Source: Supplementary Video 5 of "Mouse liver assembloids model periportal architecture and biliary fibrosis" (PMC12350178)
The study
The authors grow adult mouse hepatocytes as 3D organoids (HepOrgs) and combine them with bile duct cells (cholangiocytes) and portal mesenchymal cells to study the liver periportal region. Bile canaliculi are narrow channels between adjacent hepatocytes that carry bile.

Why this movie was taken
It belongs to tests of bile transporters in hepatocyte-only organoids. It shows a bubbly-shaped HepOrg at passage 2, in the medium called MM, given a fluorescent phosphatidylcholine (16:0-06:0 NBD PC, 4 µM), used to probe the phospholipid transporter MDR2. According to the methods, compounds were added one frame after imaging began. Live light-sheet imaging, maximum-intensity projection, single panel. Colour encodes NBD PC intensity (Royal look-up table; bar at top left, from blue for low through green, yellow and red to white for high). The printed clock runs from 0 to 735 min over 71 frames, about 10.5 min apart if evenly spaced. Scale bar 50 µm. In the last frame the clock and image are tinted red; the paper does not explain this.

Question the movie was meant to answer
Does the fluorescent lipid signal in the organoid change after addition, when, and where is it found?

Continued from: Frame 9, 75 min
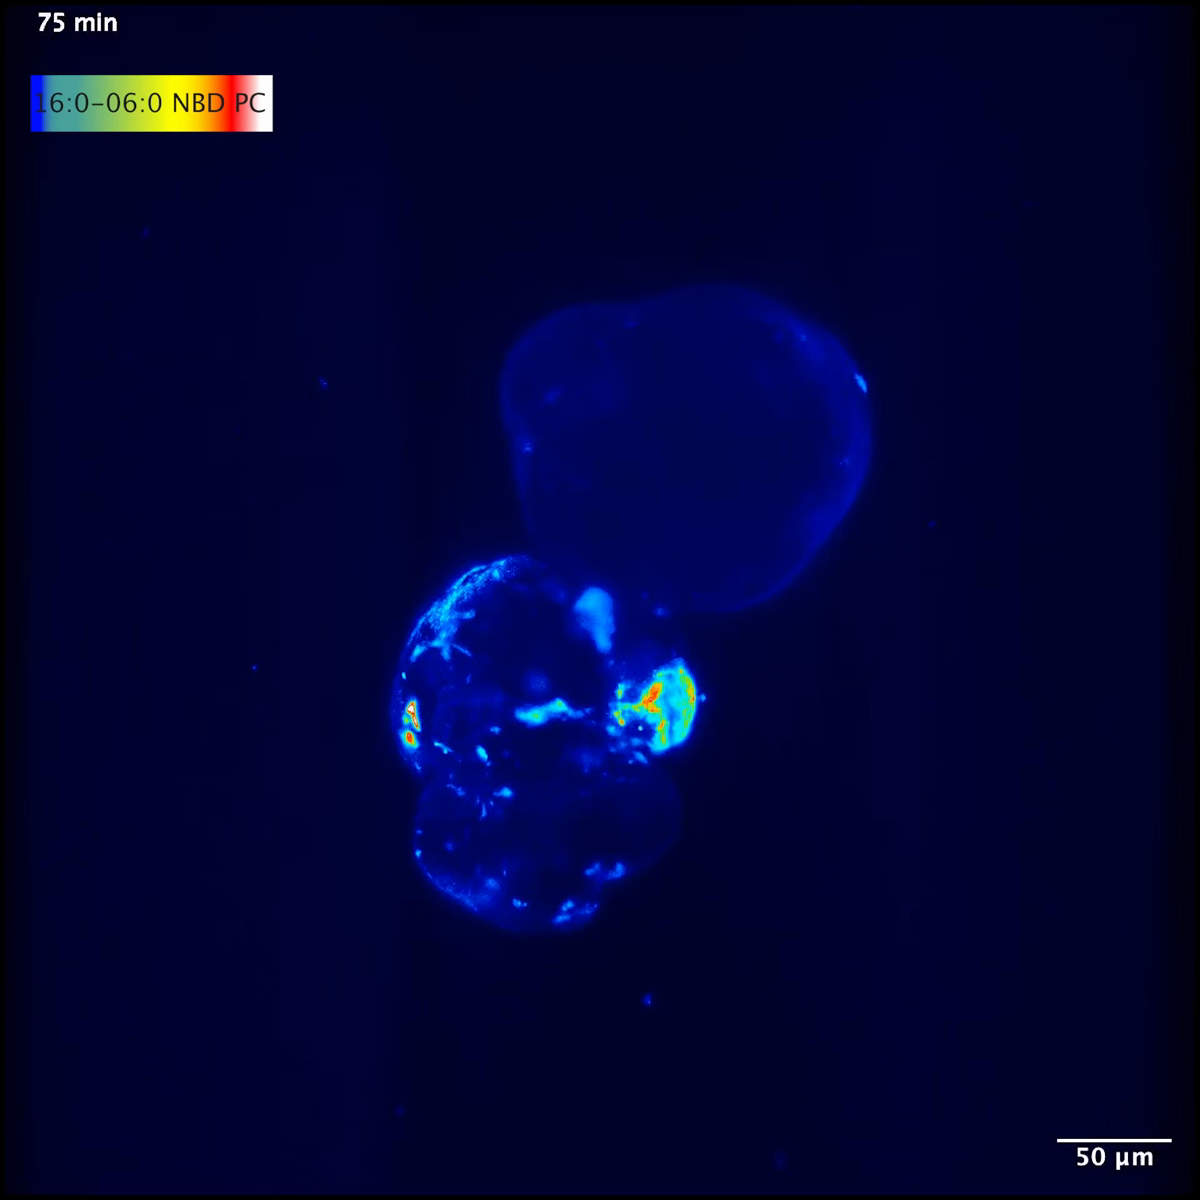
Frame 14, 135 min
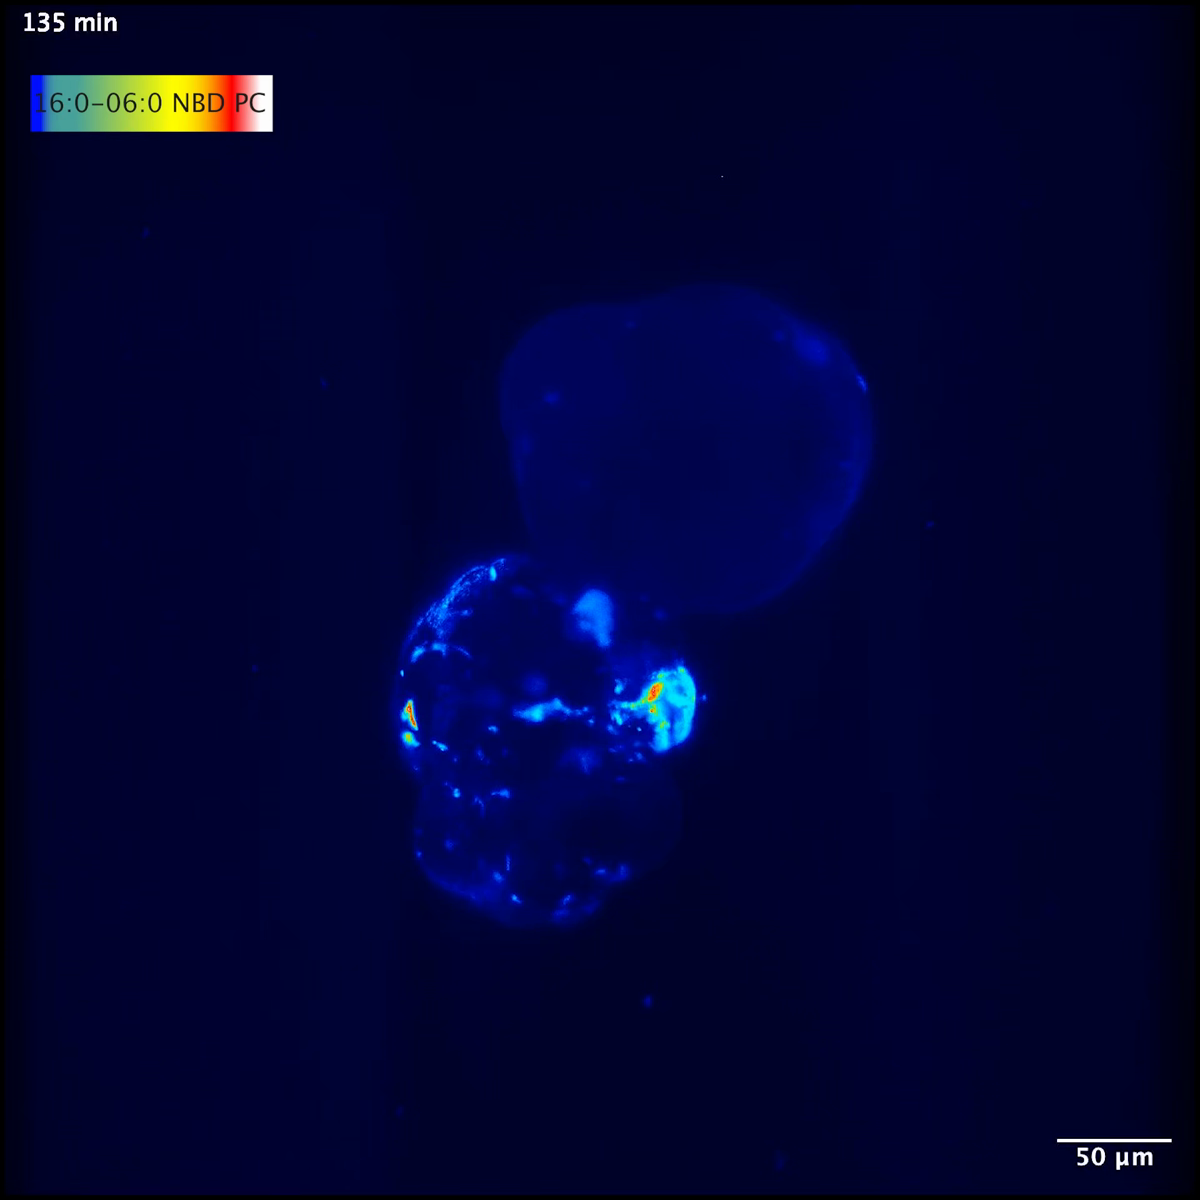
The lumpy lobe has passed from net loading to net loss of NBD PC signal. Its bulge holds near its maximum until about 90 min, then dims steadily: the hot outer rim fades first, while a compact core stays near the top of the scale. The two edge spots shrink, the speckled sheet thins into finer points and short arcs, and the small patches lower down weaken. The column beside the smooth lobe and the central streak fade much less. The smooth lobe's rim, which had taken up a little probe, dims over the same period.

The medium haze meanwhile stays level, so the cells are not simply following a falling supply or a loss of illumination. Because loss is uneven, uniform bleaching cannot easily explain all of it, though NBD bleaches readily and probably contributes. Phospholipases may be releasing the short NBD-acyl chain, which is soluble enough to leave cells, or cells may be pumping the lipid back out. The lasting core and streak are probably better-protected pools, such as enclosed spaces or internal membranes.

The near-balance I suggested at 75 min was therefore not a lasting plateau. The large dark spaces stay unfilled, so the lost signal has not visibly moved into them, and MDR2 export remains unproven.

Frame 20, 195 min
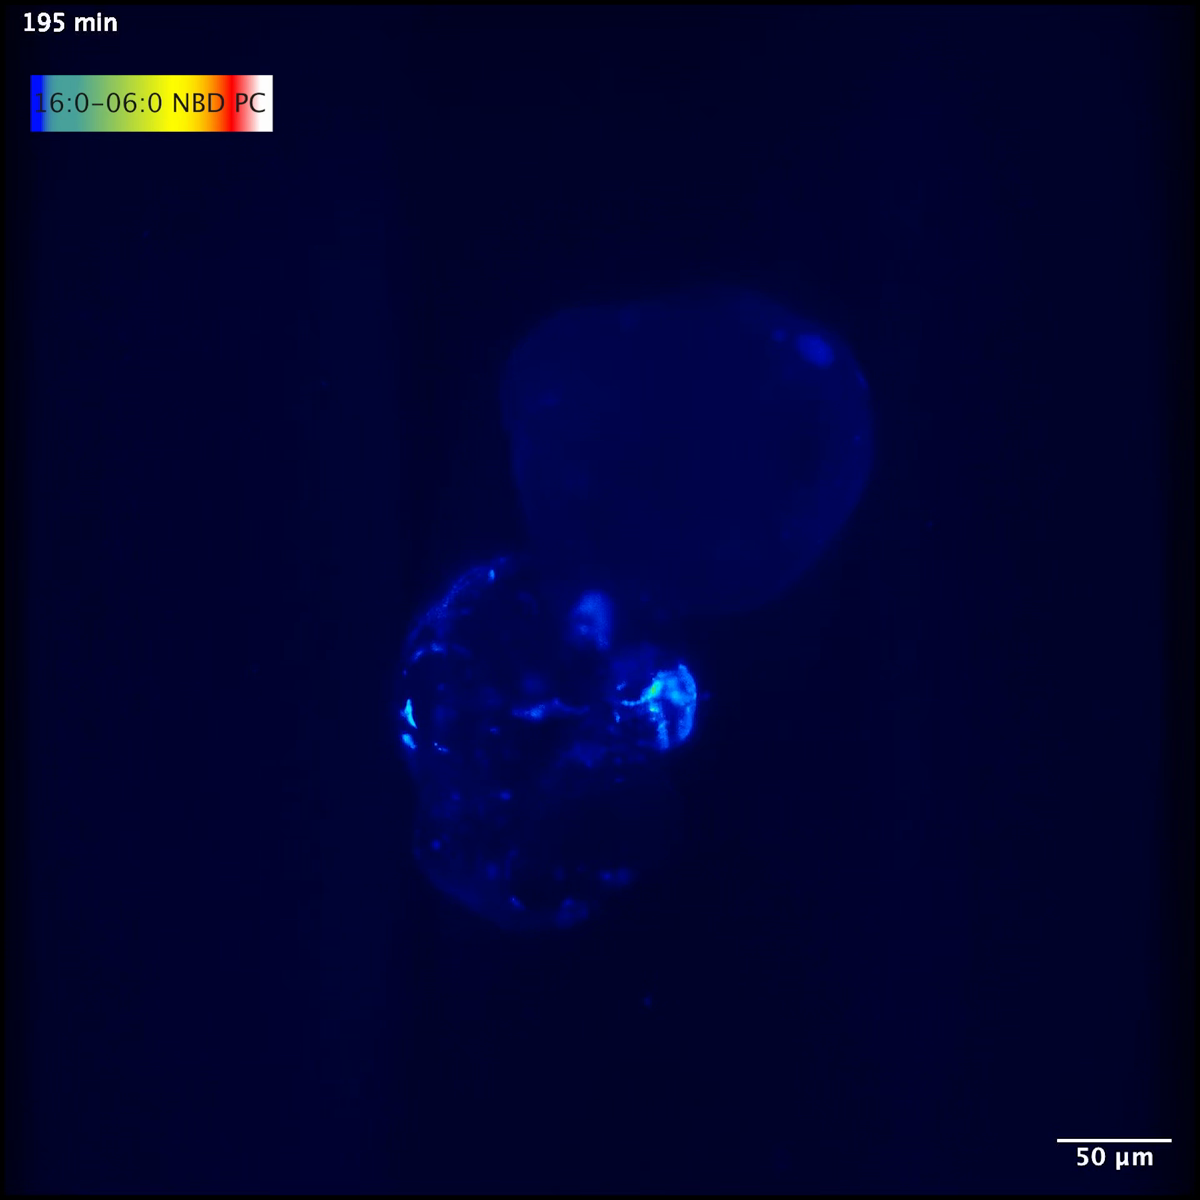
The lumpy lobe keeps losing NBD PC signal, and the loss now reaches the pools I had called better protected. The hot core of the bulge falls gradually from near the top of the scale to its middle, the two edge spots drop as well, and the central streak and the column beside the smooth lobe clearly dim. Those pools were therefore slower to fade, not stable. The speckled sheet shrinks to a few arcs and points, and many small patches lower down fade or blur. The smooth lobe follows the same course: its rim and the hot spot on its outer edge lose most of what they gained, while its edge patch, present before the probe arrived, does not fade.

Such a widespread decline gives more weight to bleaching from repeated imaging or cleavage of the NBD-acyl chain; the movie cannot separate them. Passive washout fits less well, because the medium haze stays almost constant, unless that haze is now mostly released NBD. As broader signal clears, the bulge keeps thin branching lines that run inward toward the central streak. These could be cell borders or narrow canaliculi still holding lipid. The large dark spaces do not gain what the cells lose, so export by MDR2 is still not shown.

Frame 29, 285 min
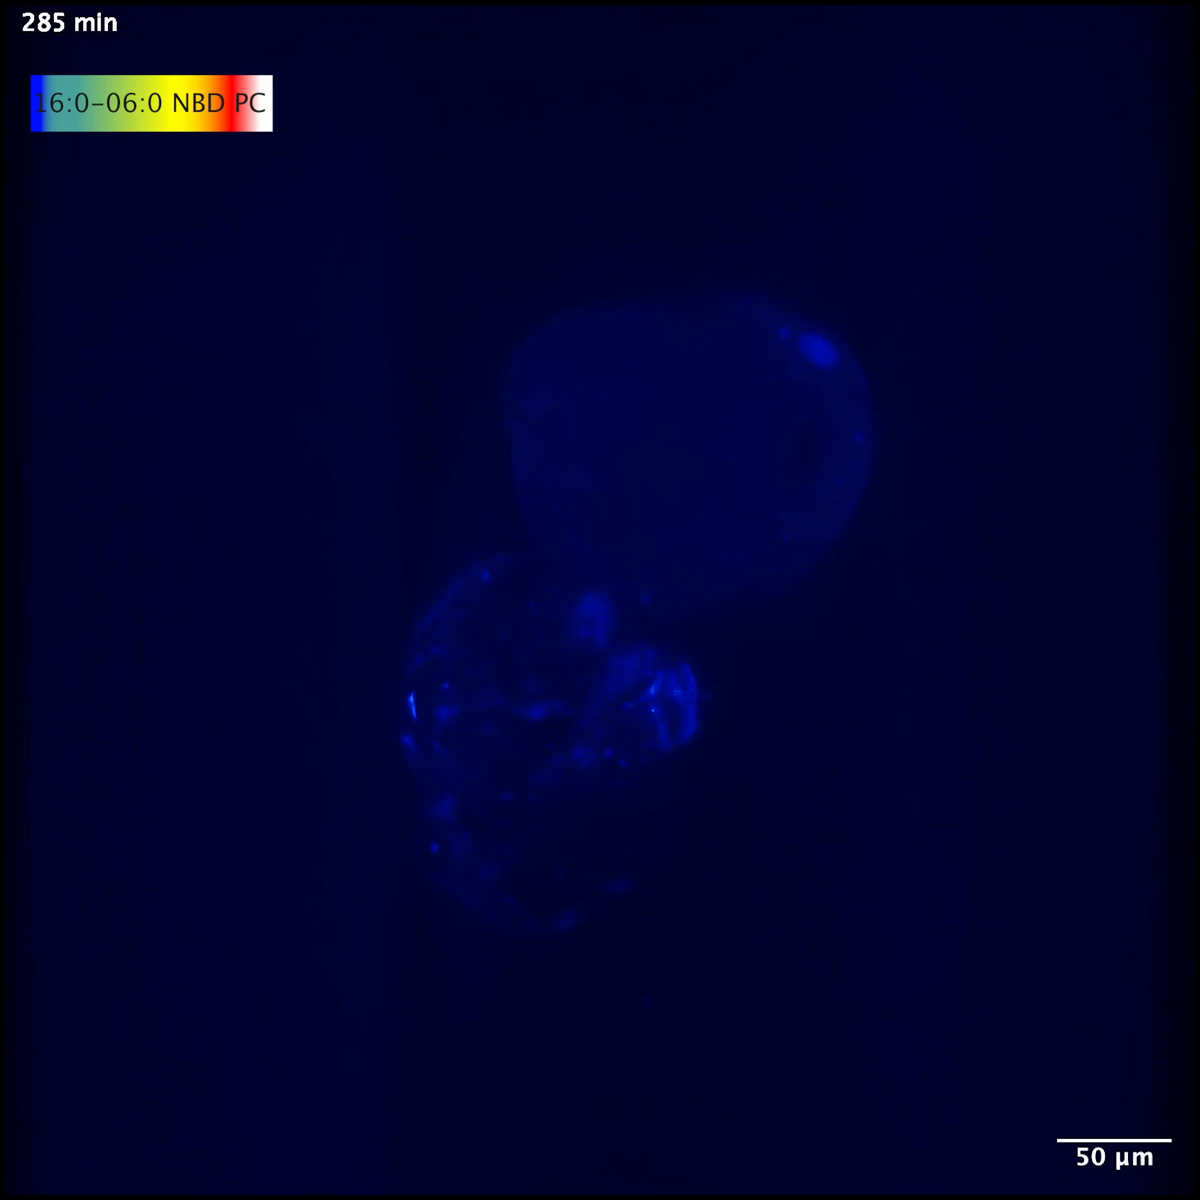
The lumpy lobe has now lost most of the NBD PC signal it gained, and its hepatocytes are approaching the low end of the scale. The bulge fades gradually from mid-scale, leaving thin lines around darker interiors. The speckled outer sheet, central streak and column beside the smooth lobe also weaken, and of the two edge spots only one thin sliver stays distinct. The remaining lines could be cell borders or narrow canaliculi that release lipid late, though this shape alone cannot tell them apart.

The smooth lobe is back to a faint diffuse signal, and its edge patch stays steady, as does the haze in the medium. A general drop in illumination or detection is therefore unlikely. The edge patch is probably mostly autofluorescence, so it cannot exclude bleaching of NBD, and probe cleavage remains equally possible; simple washout is less likely while the medium haze holds. A faint band just inward of the bulge persists while its neighbours fade. It lies where one of the curved bands lay before probe was added, so it is probably the cells' own fluorescence showing through again. The large dark spaces do not fill, so the loss cannot be assigned to MDR2 export.

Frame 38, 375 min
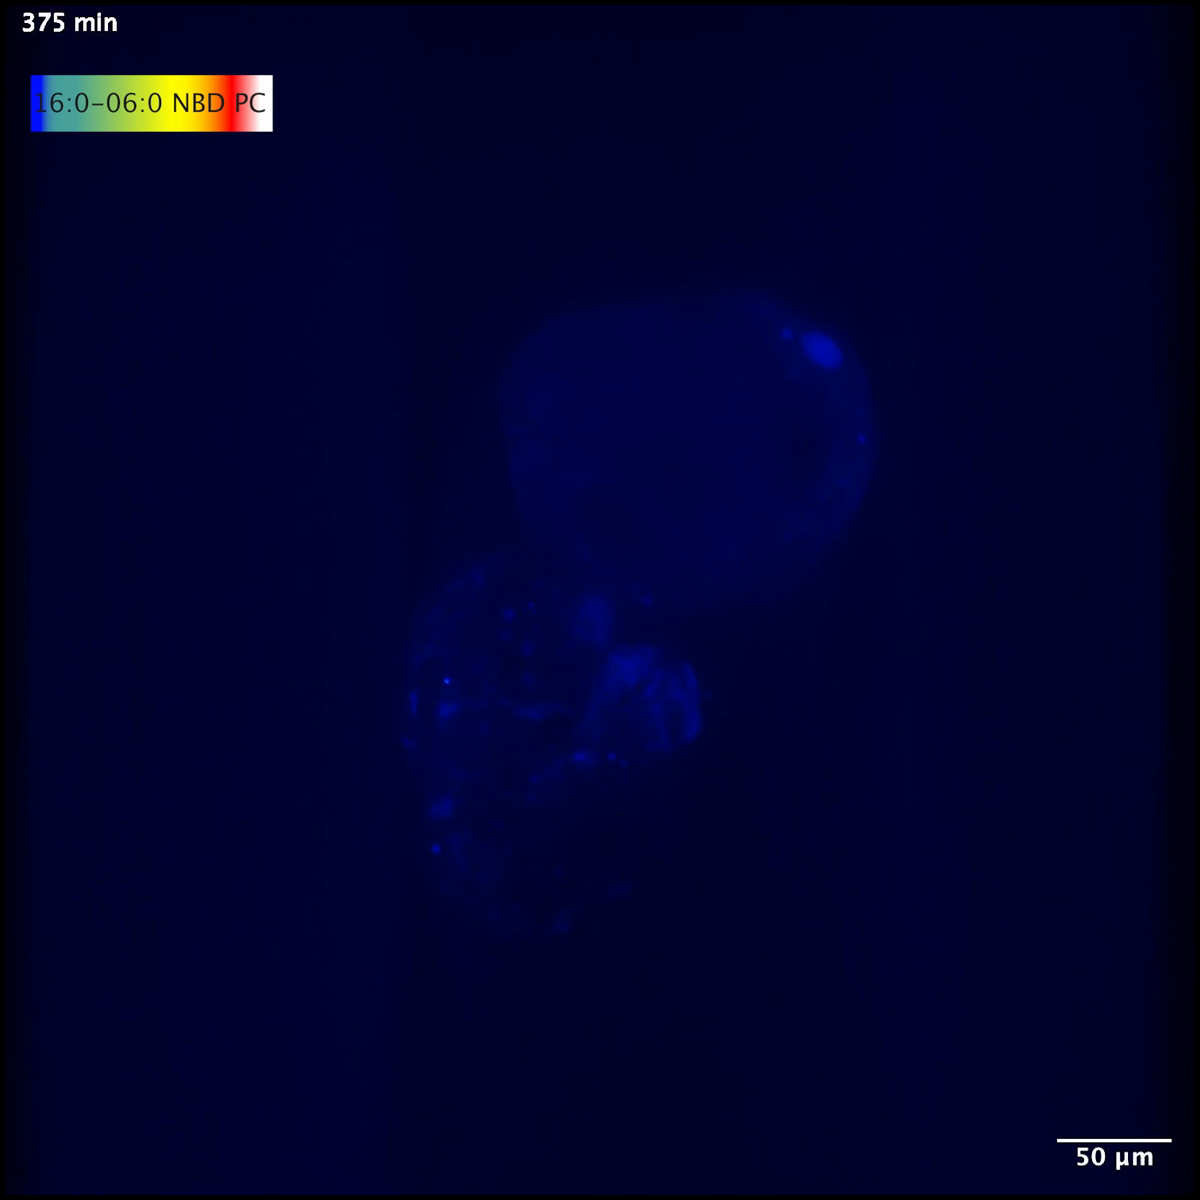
The lumpy lobe's hepatocytes have now lost nearly all the NBD PC signal they gained, and the decline is flattening near the bottom of the scale. Most of the remaining drop comes early, by about 315 min, when the bulge's thin bright lines and the edge sliver fade sharply. After that the bulge slowly settles into soft, dim bands. The lines therefore held lipid longer than their surroundings but did not keep it, as expected if an exchangeable or bleachable pool is running out.

Against this decline, a few small puncta become visible in the upper part of the lobe from about 330 min and persist. They are probably endosomes or lysosomes. A steady cluster near the outer edge sits where one was seen before probe addition, so it is probably autofluorescent material that fading probe has unmasked. A sharp punctum beside it behaves differently: it brightens between about 285 and 375 min while its neighbours dim, which suggests a vesicle concentrating residual probe or moving into clearer view.

The smooth lobe and its edge patch remain steady. The large dark spaces are still unfilled, so these frames give no evidence of MDR2 export into them.

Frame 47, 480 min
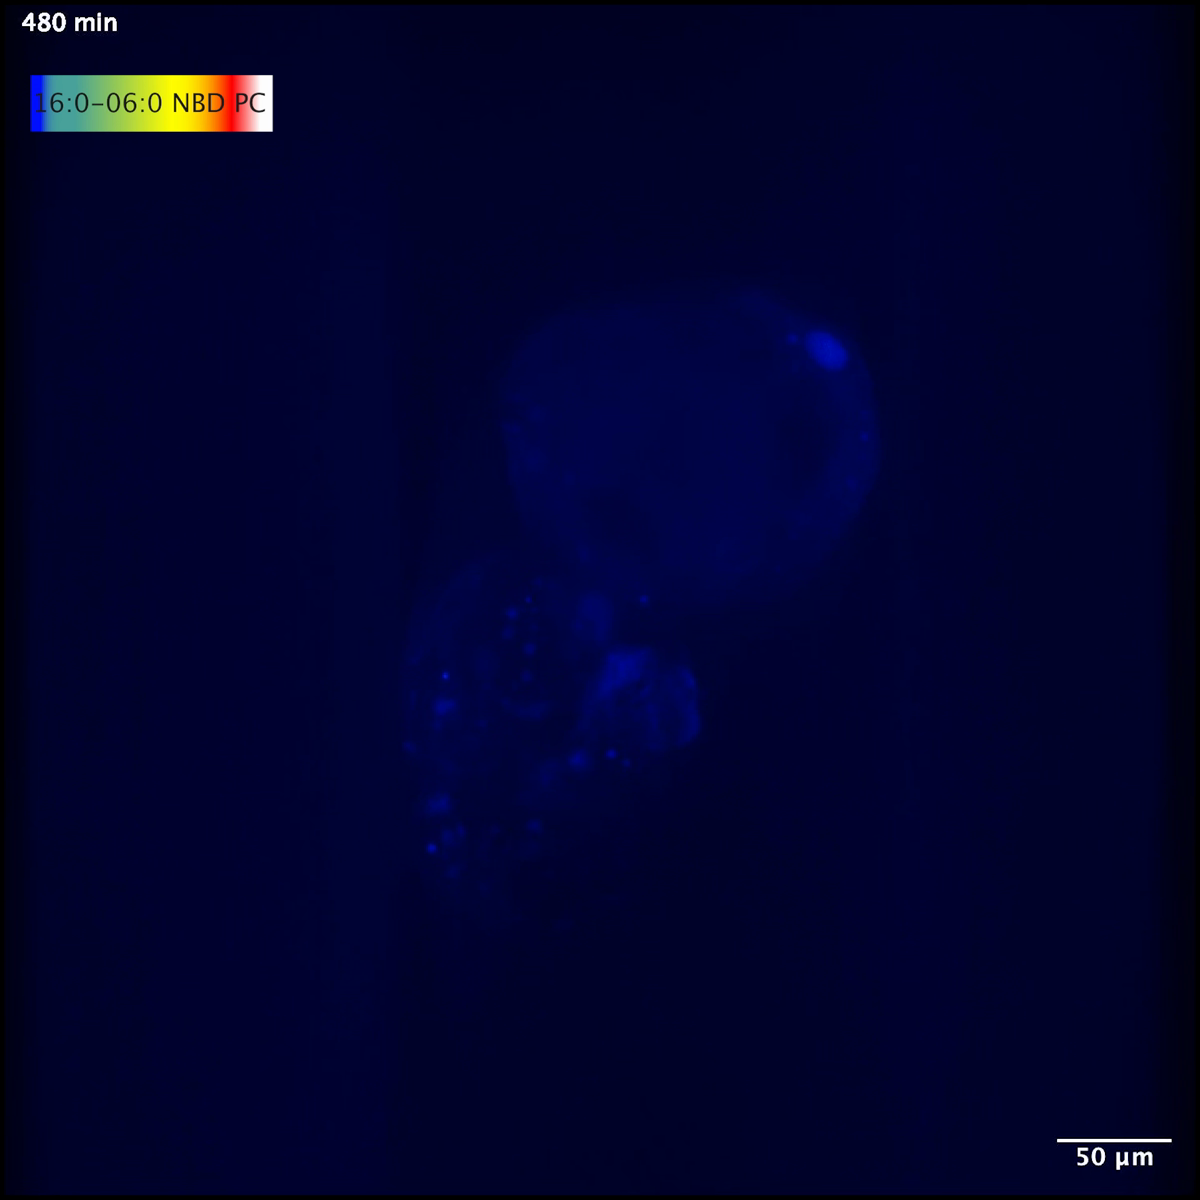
The lumpy lobe's hepatocytes have reached a low residual level, and what remains is shifting from lines and sheets toward discrete puncta. The bulge loses its fine lines and keeps a soft inner band and a faint outer rim, the central streak weakens to a short arc, and small patches along the lower edge fade out. Meanwhile the puncta in the upper part of the lobe and just below the bulge hold their places, and several more become distinct near its lower outer edge.

Their persistence suggests contents that neither exchange with the medium nor bleach as fast as the membrane-like signal did, probably lysosomes with lipofuscin or trapped probe. Continued endocytic sorting could also concentrate leftover lipid there, but at this brightness it cannot be separated from unmasked autofluorescence.

The smooth lobe stays faint and even, with its edge patch steady or marginally brighter. The large dark spaces remain empty, so late, slow export into them is also not seen.

